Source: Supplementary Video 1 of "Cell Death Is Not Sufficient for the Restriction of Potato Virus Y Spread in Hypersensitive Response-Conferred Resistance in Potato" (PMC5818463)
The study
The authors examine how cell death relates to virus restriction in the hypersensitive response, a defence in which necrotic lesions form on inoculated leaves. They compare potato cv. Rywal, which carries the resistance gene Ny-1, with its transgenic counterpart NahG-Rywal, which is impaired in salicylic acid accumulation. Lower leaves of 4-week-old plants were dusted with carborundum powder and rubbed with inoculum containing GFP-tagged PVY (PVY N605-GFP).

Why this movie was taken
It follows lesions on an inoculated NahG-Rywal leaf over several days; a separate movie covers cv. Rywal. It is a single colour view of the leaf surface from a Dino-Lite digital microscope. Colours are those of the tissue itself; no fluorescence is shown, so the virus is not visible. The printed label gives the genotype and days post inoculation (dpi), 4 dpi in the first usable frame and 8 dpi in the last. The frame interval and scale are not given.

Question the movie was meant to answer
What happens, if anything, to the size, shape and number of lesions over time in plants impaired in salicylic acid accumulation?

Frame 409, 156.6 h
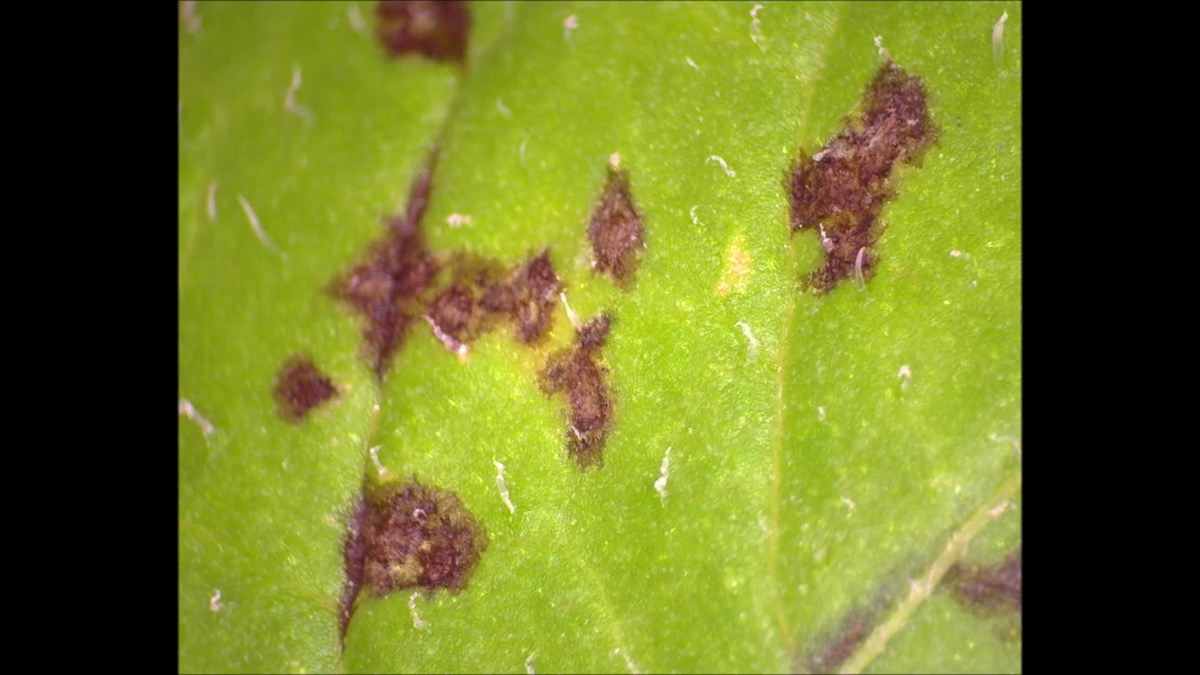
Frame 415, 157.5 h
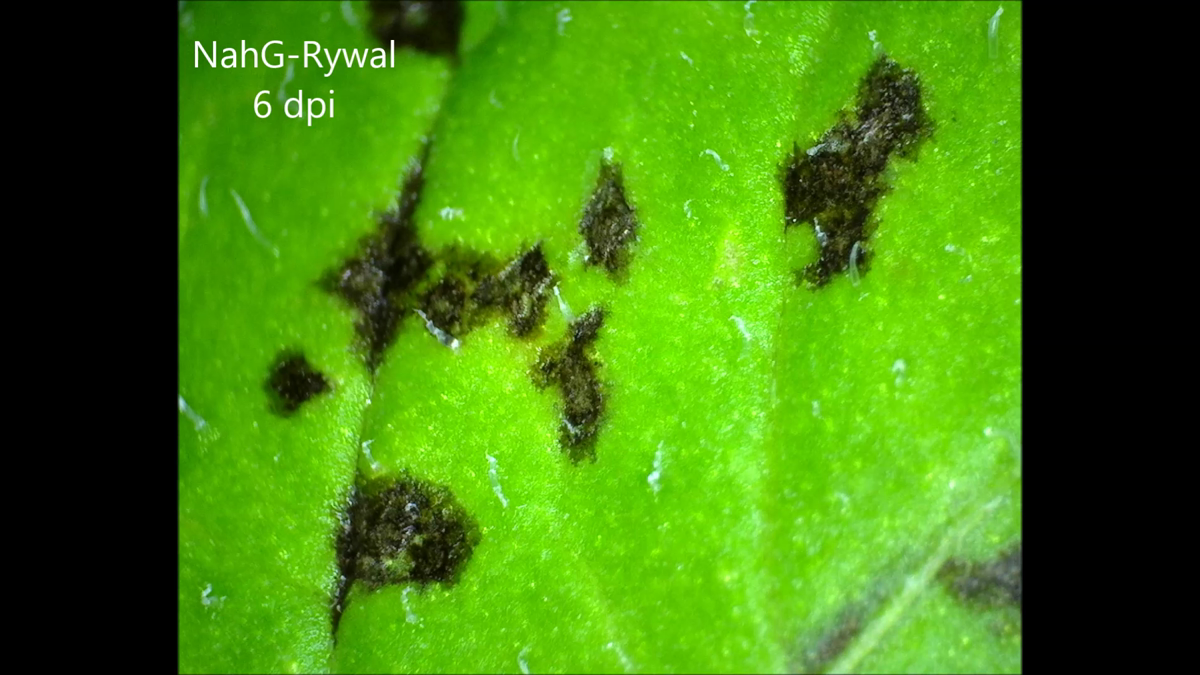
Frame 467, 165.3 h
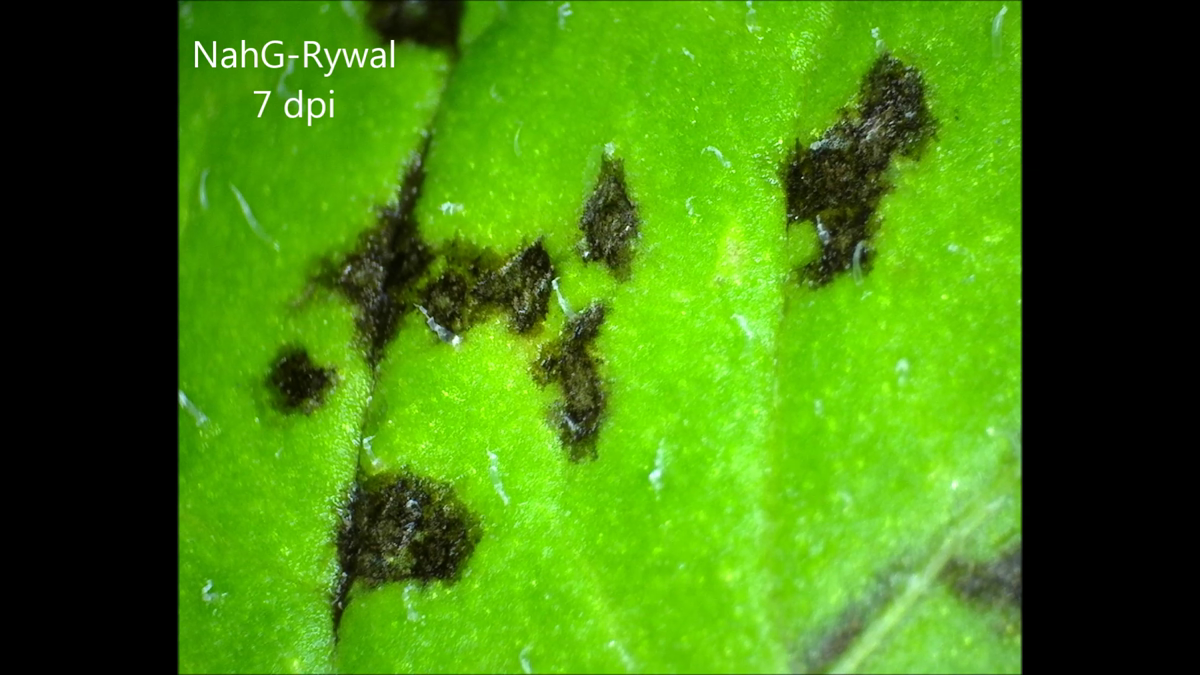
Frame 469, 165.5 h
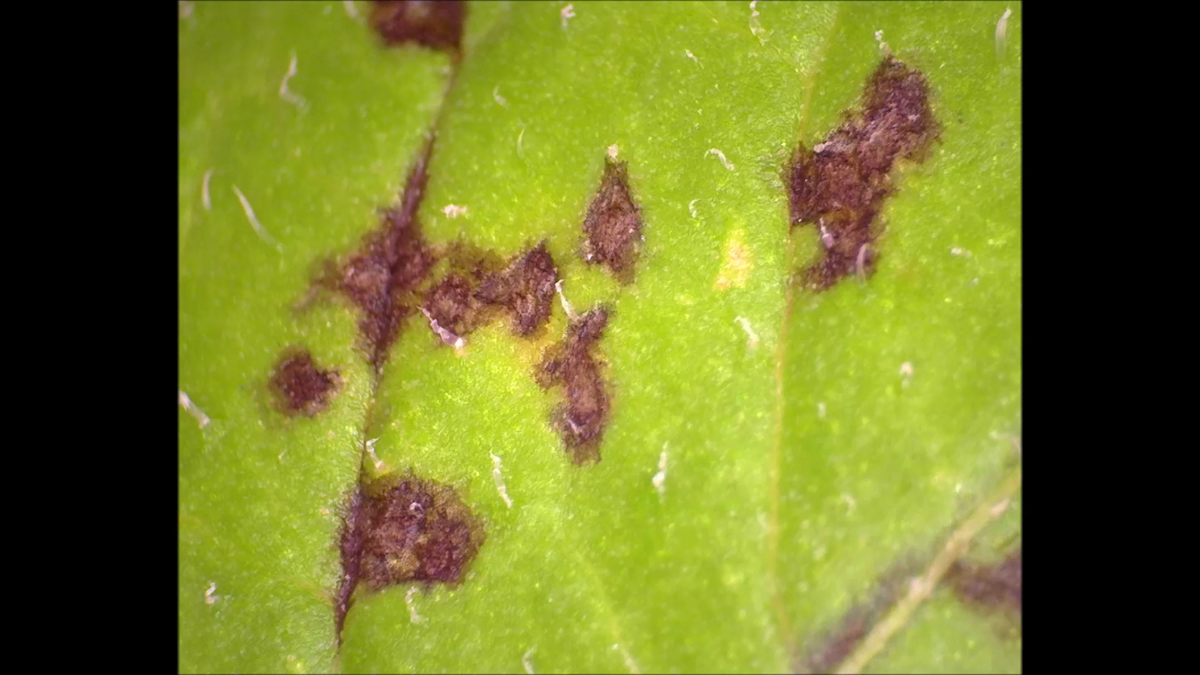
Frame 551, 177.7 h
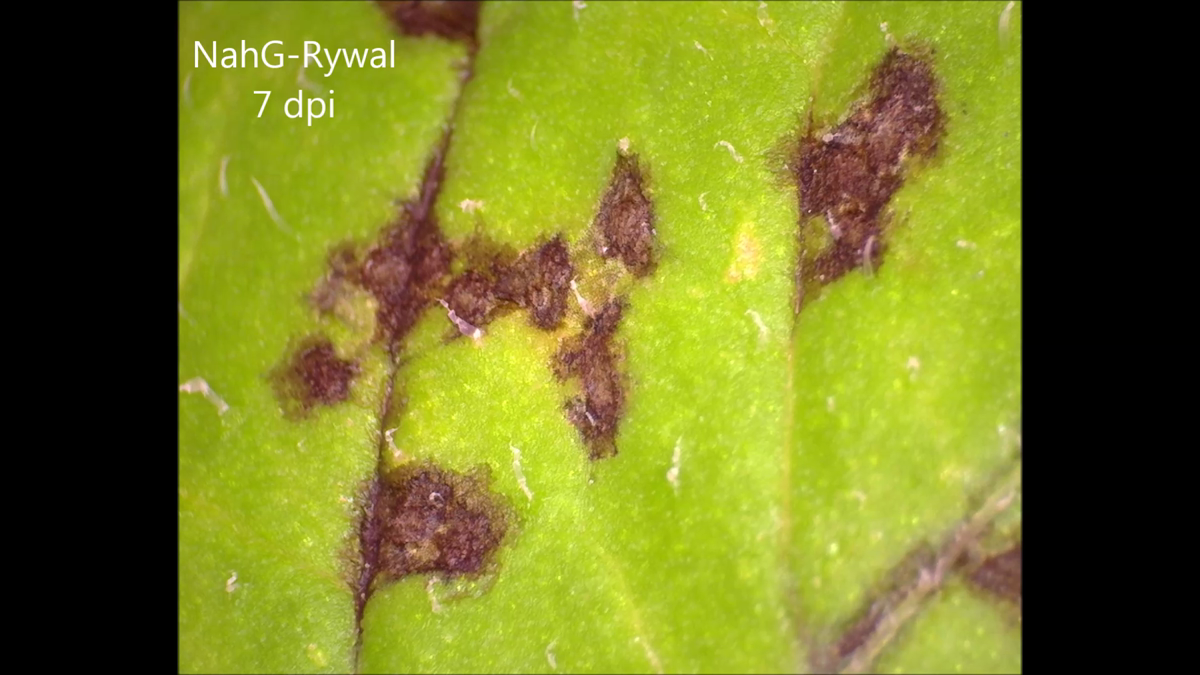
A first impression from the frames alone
Inter-lesion tissue yellows within about one to two hours of the lights returning. Seen: just after the lighting reverses (165.5 h) these areas are still green, but by 167.2 h both are distinctly yellow under the same lighting, so the colour-balance switch does not explain the change. Inference: this is fast for ordinary chlorophyll breakdown. Returning light may photobleach infected or primed cells, or water loss and changed air spaces may alter how the tissue scatters light. Known: light influences several forms of hypersensitive cell death. This may be a separate light-phase step that follows the night-phase spread of browning.

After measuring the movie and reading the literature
Two leaf patches between lesions blanch after lights-on
On one virus-infected potato leaf, two green patches caught between dying spots turned pale yellow together within about two hours of one morning's light change and then browned, but it happened on only one of three testable mornings, so the light may be the trigger or a coincidence.

The decisive test, delaying lights-on, cannot be run on this movie, and the available repeat test is mostly negative: blanching follows 1 of 3 testable lights-on events here and 0 of 3 in the Rywal movie, whose lesions are isolated.

What is seen is nevertheless clear. At the start of 7 dpi, two green patches left between lesions, on opposite sides of a vein, blanch together. Red reflectance reaches near its plateau 1.2-1.8 h after the lighting switch. Patches gain about 15-19% in red, against at most 2% in four green control patches, so the switch in colour balance does not explain it. Both lighten across their width without a clear front, then turn tan and brown over hours. In 2 of 2 blanched patches, then, blanching came before browning. Two other sites did not follow: an enclosed notch browned without blanching, and an older yellow band hardly changed that day.

Does light set the moment? Colour was flat in the preceding night, and the yellowing rate then rose about tenfold or more. A detector finds the two patches in the first window of that day and nothing in the eight later ones. With 3 first-of-day windows among about 30 usable daytime windows, one joint event would land there by chance about 10% of the time, a figure computed after the fact. Against light: B had yellowed slowly the day before and rose slightly from the first frames; A was already somewhat yellow in the first day-lit frame; both kept reddening in the next night. I put a light trigger at about even.

The mechanism is untested. Red and blue rise more than green, as would follow from lost pigment absorption or from changed scattering after turgor loss. Photobleaching and morning water loss fit about equally; the camera cannot separate them, and virus is not visible.

The source passages read mention only unlimited lesion expansion. Figure S1, Experiment 4, pictures pale then tan tissue joining lesions in daily stills, so the outcome is shown there and its timing is not. Later pages of S1 and the image pages of S2 remain unopened. The nearest paper opened, PMC5953503, shows light accelerating immune cell death with chloroplast ROS; PMC13644593 shows that darkness can also hasten collapse. What is left as new is the time course in two patches on one leaf: a new case of a known kind. Delayed lights-on with chlorophyll fluorescence and thermal imaging would decide it.

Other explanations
1. Colour balance, exposure or lighting switch: about 3%. Seen against it: controls change by no more than 2% in red while patches gain about 15-19% red and 49-60% blue under unchanged lighting. It could still account for part of the 467-469 step.
2. Focus or leaf movement: about 4%. The leaf shifts and A is soft, but tracked patches keep the change for hours and B is sharp.
3. Coincidental timing of collapse in tissue squeezed between lesions: about 40%. For: 1 of 3 mornings; Figure S1 Experiment 4 shows pale-to-tan between-lesion areas with no timing. Against: shared onset of two patches on opposite sides of a vein, next to the switch.
4. Morning water loss where surrounding dead tissue cuts supply, against photochemical bleaching: about equal, both untested. Against water loss: the enclosed notch does not blanch, though it touches a vein.
5. Ordinary chlorophyll breakdown as the fast step: about 5%; the slope is about 10-fold (B) or more (A) above the preceding hours. Plausible for slow yellow halos and whole-leaf yellowing.

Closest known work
Nearest opened: PMC5953503. In Arabidopsis, MPK3/MPK6 activation inhibits photosynthesis and causes light-dependent chloroplast ROS; light accelerates hypersensitive-like death. Same: light hastens immune cell death. Differs: chemical or bacterial trigger, no virus lesions. What is left as new: the minutes-to-hours time course of blanching in two patches between virus lesions at one lights-on.
PMC13644593 (opened): tobacco-Pseudomonas; light quality alters collapse timing, and darkness gives the earliest water-soaking, which points the opposite way.
PMC3935562 (opened): same plant lines, 16/8 cycle; NahG-Rywal shows no spontaneous yellowing or lesions; photosynthesis genes strongly down in infected NahG. No live time course.
PMC5818463 (source, opened): Figure S1 Experiment 4 pictures the outcome.
PMC13105920 (abstract only): light-dependent lesions with ROS in a rice lesion-mimic mutant.
Six searches of open-access titles and abstracts found no closer case; that is a limited search.

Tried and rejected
- First registration script failed on a function argument and was rewritten. Whole-region difference maps were contaminated at lesion edges by leaf movement; replaced by local tracking and a locally warped detector.
- Repeat at other lights-on events: nothing at the strict threshold in 139-175 or 297-357; at the looser threshold, small scattered patches, none between lesions. Frames 1-13 and 641-647 are unusable (movement, refocus).
- The detector is not perfectly clean: it also fires on small patches, mostly near the blurred upper-left edge, in several night windows and at 469-473 strict and 493-505 loose; a small loose hit lies beside the right lesion at 477-481. In 4-frame windows B passes only the loose threshold.
- Enclosed notch in the right-vein lesion as a test of enclosure: negative, no blanching.
- Pale crescent under the lower-left lesion: gradual from about 481, larger by the end of the night, not a sharp lights-on event.
- Texture loss in A: confounded by focus.

